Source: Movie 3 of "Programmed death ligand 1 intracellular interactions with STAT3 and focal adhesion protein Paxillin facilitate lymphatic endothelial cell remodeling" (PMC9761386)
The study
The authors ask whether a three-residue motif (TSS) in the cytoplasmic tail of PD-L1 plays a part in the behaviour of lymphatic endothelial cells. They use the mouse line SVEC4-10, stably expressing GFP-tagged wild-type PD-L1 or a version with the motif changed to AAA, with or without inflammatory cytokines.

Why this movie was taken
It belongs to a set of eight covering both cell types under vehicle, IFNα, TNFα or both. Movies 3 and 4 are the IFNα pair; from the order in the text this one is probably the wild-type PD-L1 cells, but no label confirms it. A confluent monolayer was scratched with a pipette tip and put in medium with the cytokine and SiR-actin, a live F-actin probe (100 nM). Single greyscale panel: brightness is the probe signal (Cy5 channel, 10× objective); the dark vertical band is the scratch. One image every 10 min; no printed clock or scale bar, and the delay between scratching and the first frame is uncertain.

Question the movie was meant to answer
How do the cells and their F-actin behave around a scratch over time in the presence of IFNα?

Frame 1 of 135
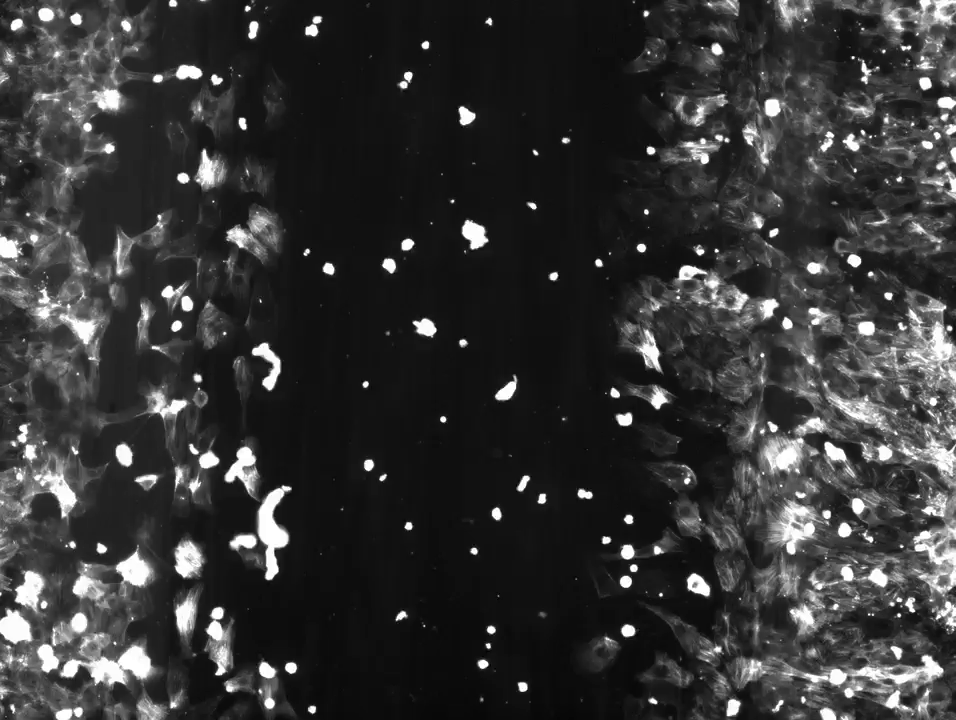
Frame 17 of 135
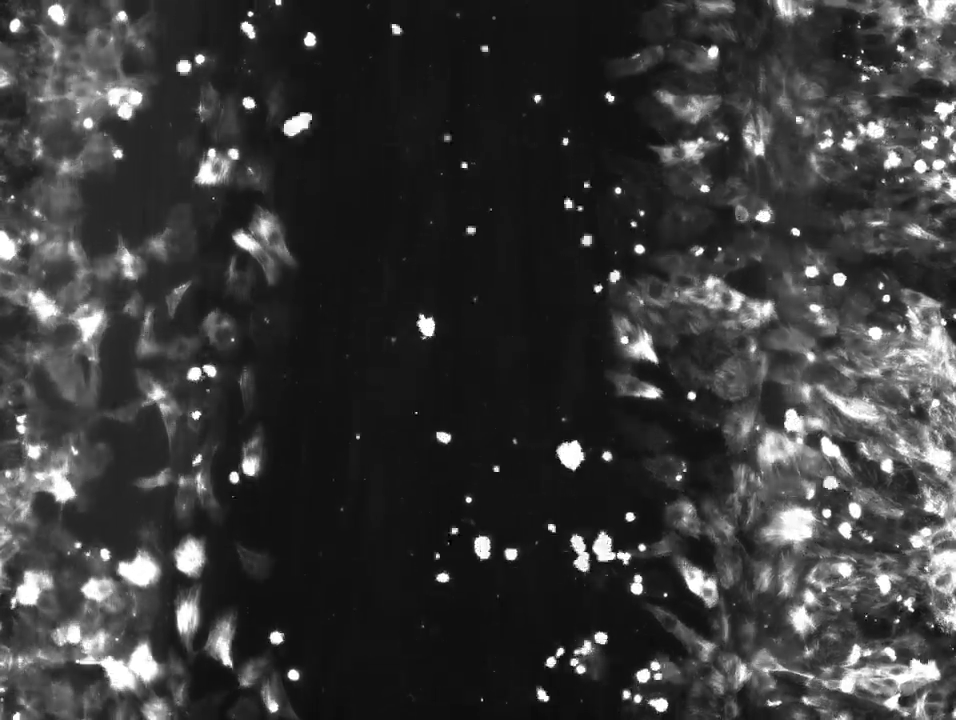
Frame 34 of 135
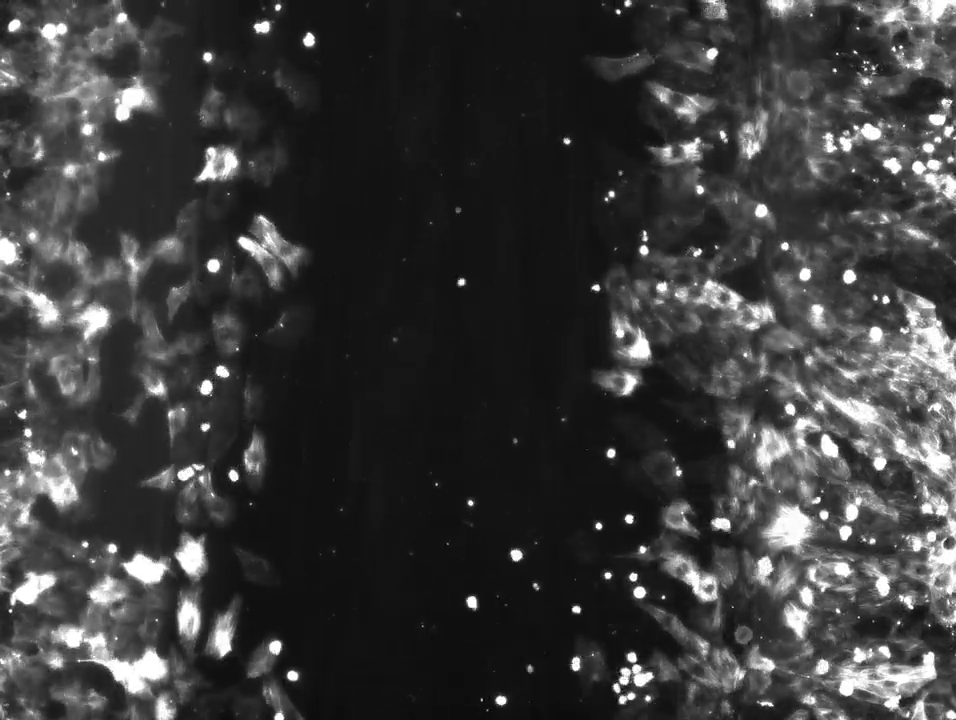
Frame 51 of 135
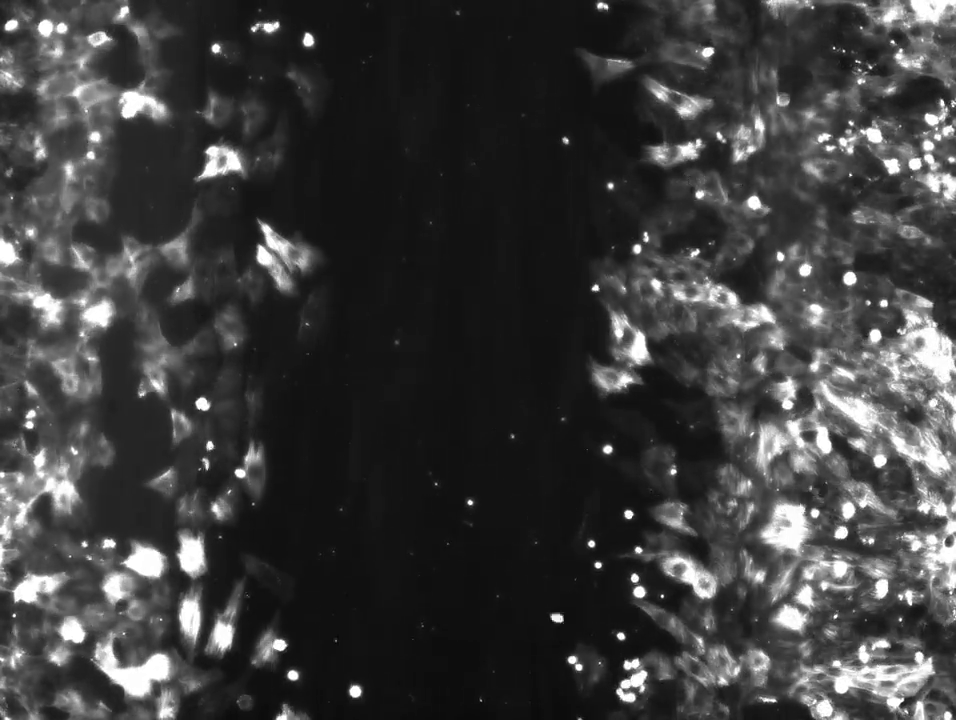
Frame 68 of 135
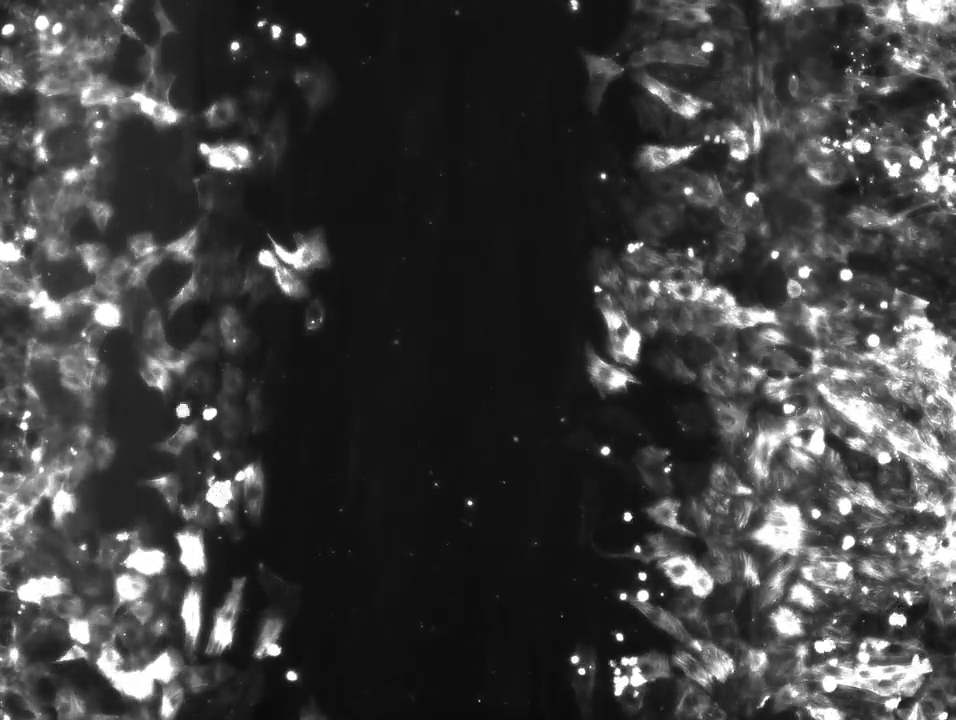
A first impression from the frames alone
A cell's high or low F-actin signal appears to pass through mitosis to both daughters. Seen: the very bright cell that rounded low on the right margin by frame 4 gave two bright daughters, still bright at 135. The actin-rich cell that rounded around frame 81 also gave two bright lobes. Faint mothers in the bay (rounded around 73 and 96) and below the V (around 68) lit up only while round, and their daughters spread out faint again. One partial counterexample: the moderately bright elongated cell that rounded around frame 104 gave rather faint daughters. Inference: cortical F-actin is rebuilt at each division, so matching levels before and after suggest a lasting cell state. Candidates are PD-L1-GFP dose, contractile programme, ploidy, cell thickness or probe efflux. If it follows PD-L1 level, it would bear on the paper's question within a single field.

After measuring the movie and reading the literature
Bright cells divide into bright daughters, faint into faint
When these lymphatic-vessel cells divide, in all eight families measured in this movie the two daughters kept roughly the mother's high or low actin-dye signal (62-90 % of it), which simple sharing of the mother's contents may largely explain and which does not show a remembered cell state.

The cause cannot be tested here: only Cy5 was recorded, without PD-L1-GFP, phalloidin or an efflux blocker. What is seen is narrower.

The monolayer is a mosaic of cells with very different SiR-actin signal. In 8 of 8 measurable families in this movie, daughters kept the mother's rank, at 0.62-0.90 of her level. Sisters are more alike than shuffled daughters (|log2| 0.24 against 1.43, p 0.0005), and local brightness does not account for it (partial r 0.97). These are hand-placed, unblinded regions over a wide range, so r = 0.99 flatters the link. The reader's counterexample at frame 104 has daughters at 0.90 by mean. The showpiece, the low right pair, has no 'before': its mother is contracted and saturated in frame 1.

Movies 1, 2 and 4 repeat the trend loosely: r 0.85, daughters 0.34-0.80 of the mother, sisters up to 2.6-fold apart. In Movie 1 alone sister likeness misses significance (p 0.065). Movie 7 had one division, not measured. The trend is not specific to IFNα, nor, by presumed labelling, to wild-type PD-L1.

The first reader argued that cortical actin is rebuilt at mitosis, so matching levels suggest a lasting state. That step does not follow. Sharing one labelled pool between two half-sized areas restores the mean automatically. The total signal was about conserved in 5 of 9 scorable families (0.84-1.14). It was not in the other 4, which lost 26-49 %. Sharing is therefore the simplest main account, at about 50 %, but not a complete one. All 16 families were dimmer after division, so no return to a set point is seen within the few hours measured.

Other readings stay open. A lasting level is hinted at by the low right lobes brightening together for some 15 h, though that region saturates and may take in neighbours. Inherited differences in dye uptake or efflux fit equally: verapamil prolongs SiR-actin retention in another cell type. Sisters also share a place, and neighbouring tissue is itself correlated.

The paper text read, Figs 2 and 3 and the supplementary legends contain no lineage or cell-to-cell F-actin analysis; the supplementary images could not be displayed. Sister and mother-daughter likeness, with partition as one cause, is established for transcription reporters (PMC6418128). What remains is a new readout of a known kind. A practical caution, inferred: bright and faint patches may partly be families, so cells in one field may not be independent samples.

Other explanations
1. Cell-intrinsic state (PD-L1-GFP dose, contractile programme, ploidy) that re-sets F-actin after division. For: the order survives even where the total is lost (E20); the low right pair kept gaining (box sum 200k at frame 22, 470k at 135), so content is added. Against: up to 31 % of that pair's counted area is saturated, the box can include neighbours, tissue also brightens, and sisters share a niche. Every daughter pair is dimmer than its mother at 2-5 h, so no return to a set point is shown. About 18 %.
2. Inherited difference in probe uptake or efflux (dye, not actin). For: faint mothers stay below the bright, saturating ones even when round (129-135), so the difference is cell-wide. Untested; can coexist with sharing. About 17 %.
3. Shared location, thickness or focus. For: very faint families lie at the margin or bay; points 25 px apart correlate at r about 0.4, and an undivided spot with itself at 0.72-0.79. Against: partial r 0.97; E81 is 188 in surroundings of 34. Sister likeness cannot be fully separated from shared place. About 10 %.
4. Selection and hand-placed ROIs. Inflates r; the looser other movies (0.85; Movie 1 sisters p 0.065) suggest the true link is weaker than 0.99. About 5 %.

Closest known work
PMC6418128 (passages opened), nearest: in mouse ES cells reporter levels are highly correlated in sisters right after division, explained there by partitioning of reporter molecules, and mean transcriptional activity passes from mother to daughter; it warns that inherited and microenvironmental factors may be indistinguishable. Same: sister and mother-daughter likeness and the partition account. Differs: transcription reporters, about 50 sister pairs per line, not F-actin.
PMC6637207 (passage opened): SiR-actin in mesenchymal stem cells; verapamil prolongs probe retention, high doses may reorganise actin. No lineage result in the passage returned.
PMC7932692 and PMC12684325: abstracts only (bacterial sister divergence; current actin probes alter dynamics).
What is left as new: only the readout (SiR-actin level across 8 families of lymphatic endothelial cells). No paper measuring this was found in 9 searches, which is limited.

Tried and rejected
- Exact halving: my first three families fitted; extending to nine gave 5 for, 4 against, so the probability was lowered from 65 to 50 %.
- Location as sole cause: disfavoured by ring controls, not excluded.
- Automatic detection: mostly debris; divisions confirmed by eye.
- Bleaching, drift, display jumps: none seen.
- E104 as counterexample: 0.90 by mean, total 0.69-0.94.
- V-cell mitotic value (2) was a misplaced ROI, ignored. E71 total contaminated.
- E55, E97, E105, E23, E103 and several other-movie events (1#4, 1#5, 1#12, 1#14, 1#18, 2#13, 2#14, 2#16, 4#26) had daughters too ambiguous or faint to score, which may bias the sample.

